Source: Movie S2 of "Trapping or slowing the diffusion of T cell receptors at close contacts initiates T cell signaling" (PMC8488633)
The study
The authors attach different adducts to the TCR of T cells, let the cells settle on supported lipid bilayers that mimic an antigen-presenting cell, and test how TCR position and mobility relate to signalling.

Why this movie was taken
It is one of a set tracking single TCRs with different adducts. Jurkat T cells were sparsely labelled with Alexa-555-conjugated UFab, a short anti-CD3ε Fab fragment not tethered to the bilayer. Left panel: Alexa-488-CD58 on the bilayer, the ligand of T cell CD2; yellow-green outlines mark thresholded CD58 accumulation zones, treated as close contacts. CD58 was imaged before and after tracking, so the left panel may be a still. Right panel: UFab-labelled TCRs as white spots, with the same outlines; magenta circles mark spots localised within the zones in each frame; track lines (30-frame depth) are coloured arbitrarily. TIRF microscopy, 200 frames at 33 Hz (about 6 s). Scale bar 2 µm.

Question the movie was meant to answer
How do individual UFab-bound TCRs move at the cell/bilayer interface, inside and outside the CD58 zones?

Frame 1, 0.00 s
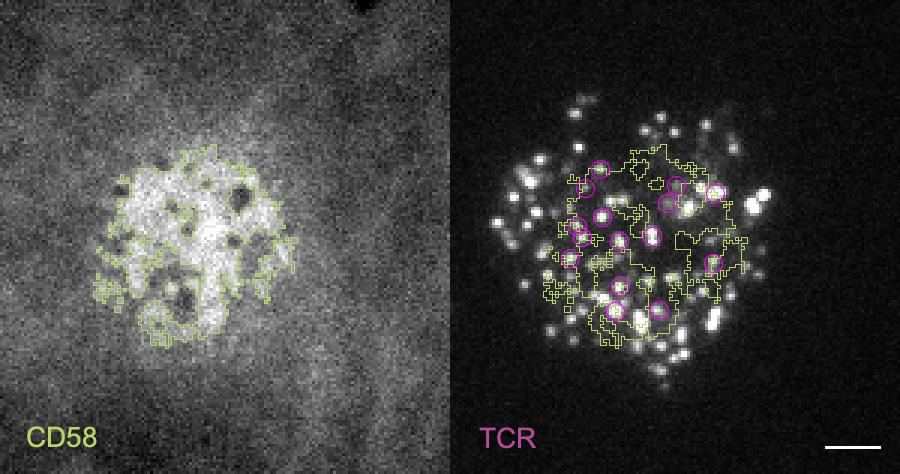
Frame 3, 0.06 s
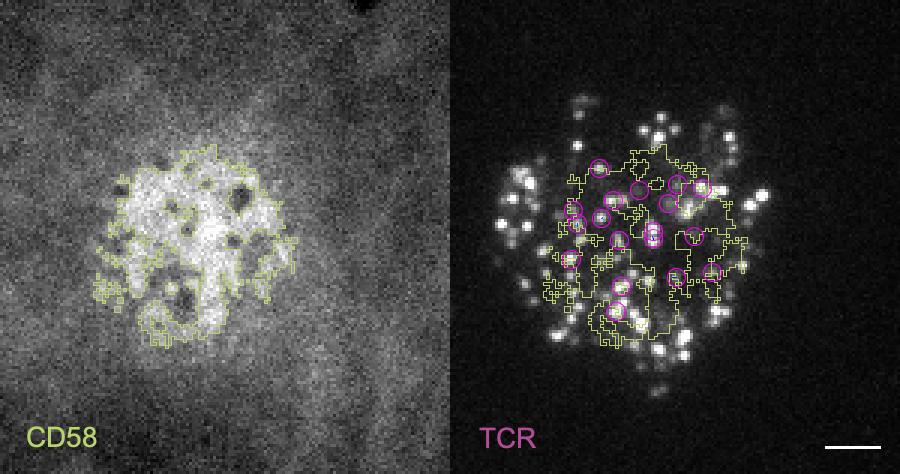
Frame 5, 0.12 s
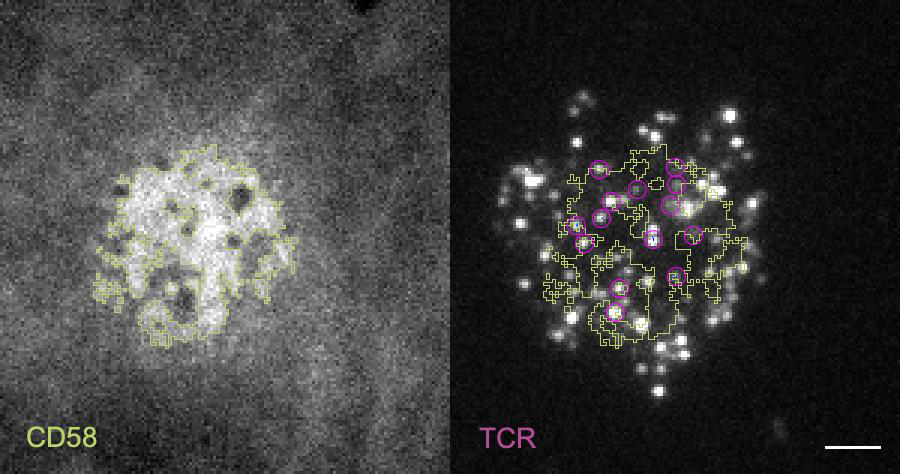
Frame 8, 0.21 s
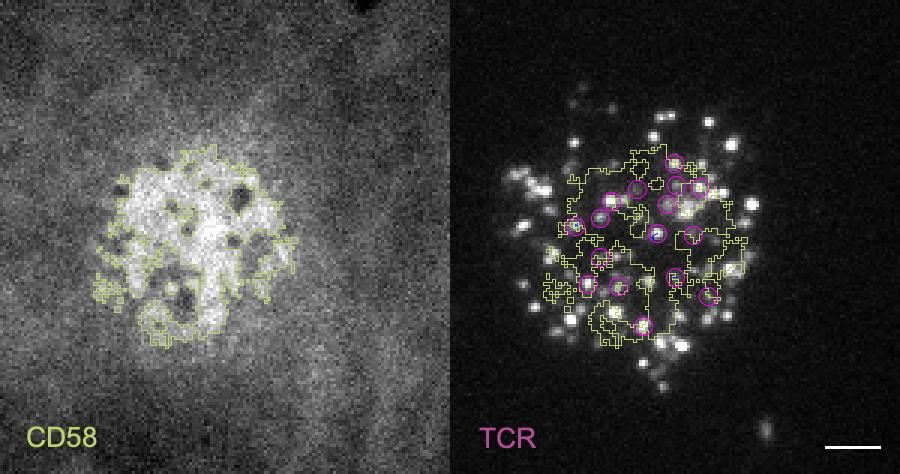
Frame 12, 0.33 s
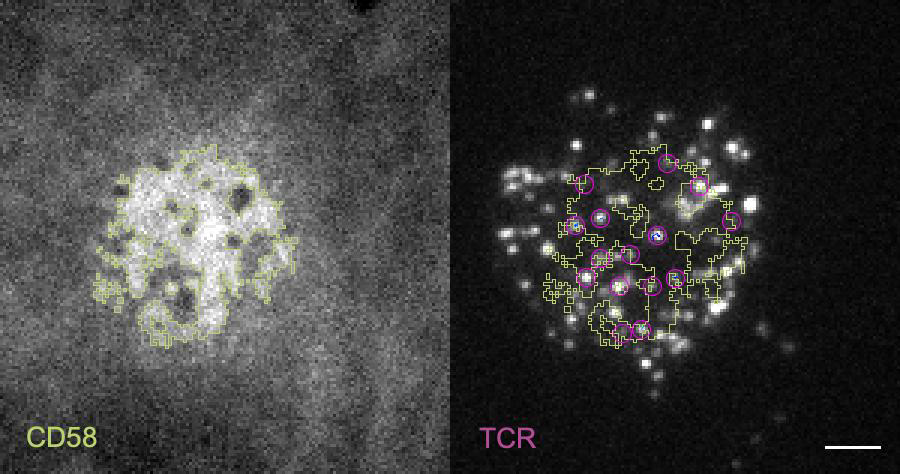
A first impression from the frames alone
The same sites are marked again after dark periods, from the first frames to the last. Seen: the site beside the upper gap, described in the notes as held from 0.82 s, already carries a mark at the same place in the sheet frames at 0.00-0.21 and 0.45 s, so it spans the whole movie. The inner rim of the lower gap is marked by bright spots at 0.00-0.15 s, dimmer ones at 0.78-2.9 s, and again from about 4.1 to 5.46 s. The tip of the lateral gap is marked at 0.06-0.21, 1.18, 1.54, about 2.1, 3.26, 4.6-4.9 and 5.6-6.0 s. Inference: the site may persist while its occupants change, as expected for a trap (actin anchor, signalling scaffold, membrane fold) that catches successive UFab-bound TCRs. Repeated blinking of one held dye is possible. The serious artefact is a fixed fluorescent impurity, UFab stuck to the bilayer or fixed background giving weak false localisations, since many late marks are dim.

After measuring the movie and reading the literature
Same spots under a cell light up again
In this one T cell, places where a labelled receptor stood still and went dark lit up again in 40 of 101 cases, about three times more often than nearby places, but the same happens outside the contacts and with other labels, and the movie cannot tell a returning or flickering receptor from a new one.

The test that the trap idea most needs, proof that a site changes occupant, cannot be run on these movies: there is one receptor colour, no cell-free bilayer, no actin drug and no measured blinking rate.

What is seen is recurrence. In this single cell, after a stationary spot ended and its place stayed free of detected spots for ten frames, 40 of 101 places in the CD58 zones were marked again within 60 frames, against 12.5 expected at nearby points. The excess is confined to roughly 250 nm. Most marks are real light, although 12% are near the noise limit.

The examples chosen by the first reader are weaker. Of four named sites, only the lateral-gap tip has a clear dark period (19 frames). The upper-gap site is never dark, and the inner rim and central sites are dark for at most three and four frames in a row. Those 'returns' are largely lasting or dimming spots that the detector loses.

The recurrence is not special to contacts or to UFab. It occurs outside the zones of the same cell (40 of 114 against 19.2) and in all three other movies opened, one cell each, including HaloTag TCR (94 of 208 against 44.8). The zones of S3 and S4 hold too few events to judge.

The cause stays open. Spots that switch on in place are strongly enriched in the zone (18 against 2.9), but arrivals from within 9 px are enriched too (16 against 7.6), and the two excesses do not differ reliably. In the HaloTag movie the arrival excess is clearly larger (29.7 against 9.5). In-place returns are also not tightly centred on the old position, 6 of 18 within 1.5 px, which speaks against blinking of a motionless dye as the whole story. Still, an 'arrival' may be the same receptor wandering back, UFab carries about two dyes, and 37% of UFab jumps are nearly immobile. I favour re-detection of the same slow receptors (about 60%), with sites that hold successive receptors at about 20% and membrane topography behind that.

The source paper reports slow receptors (Figs 1 and S1) and bulk microclusters (Figs 4 and S7), but nothing I opened maps recurrence. The nearest paper opened, PMC9320997, already maps confinement hotspots of other receptors; only the return count for TCR is left as new. Sparse two-colour labelling with a membrane marker would decide: if the second colour never follows the first at a site, the trap reading fails.

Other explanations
(a) Persistent places that hold successive TCRs (actin, scaffold, fold), about 22%. For: arrival excess in all five regions tested (zone 16 vs 7.6; S2 outside 22 vs 12.1; S1 zone 65 vs 35.3; S3 outside 40 vs 11.2; S4 outside 11 vs 3.0). Against: an 'arrival' only means a spot within 9 px beforehand, so it can be the same receptor coming back; not tied to contacts or UFab; no identity test. (b) More membrane or nearer membrane at fixed places, about 13%: fits dim on/off light at gap edges; no membrane marker here; authors' bulk control gives mean R about 0.1 over 22 cells (Fig. S7F), which is at saturating label. (c) Fixed impurity, stuck UFab or autofluorescence as the main cause, about 5%: no comparable fixed spots obvious off the cell, but it remains possible for the never-dark upper-gap object. (d) Noise localisations: rejected for most circles, though the dimmest 12% are within the null 99th percentile.

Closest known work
Nearest opened: PMC9320997 (passages): heat maps of overlapping confinement zones reveal confinement hotspots of neuronal receptors; same kind of map, different cells and receptors, no dark-period test in the passages read. What is left as new is only a return count for TCR in these movies, cause unknown. PMC8488633 (opened, source): same movie; slow population, no recurrence analysis found. PMC7060173 (opened, passages): blinking and several dyes make one molecule appear repeatedly. PMC11217499 (opened, passages): membrane topography mimics clusters in live cells. Not opened, abstracts only: PMC7536177 (blinking cycles of several seconds), PMC5821895 (TCR/CD45 in microvilli). Searches in checks returned no TCR site-refilling study; they cover open titles and abstracts only.

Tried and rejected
My first report said returns were mostly in-place switching; the full split contradicts this and it is withdrawn. First zone mask leaked, so the nulls of a check are void and replaced; a check returned nothing. Raw traces of a check contain outline offsets; replaced by masked traces. Low-threshold test of a check (25/54 vs 7.6; deduplicated 23/50 vs 7.2) repeated at four thresholds with and without static subtraction. Rejected: zone- or UFab-specificity; noise as general cause.

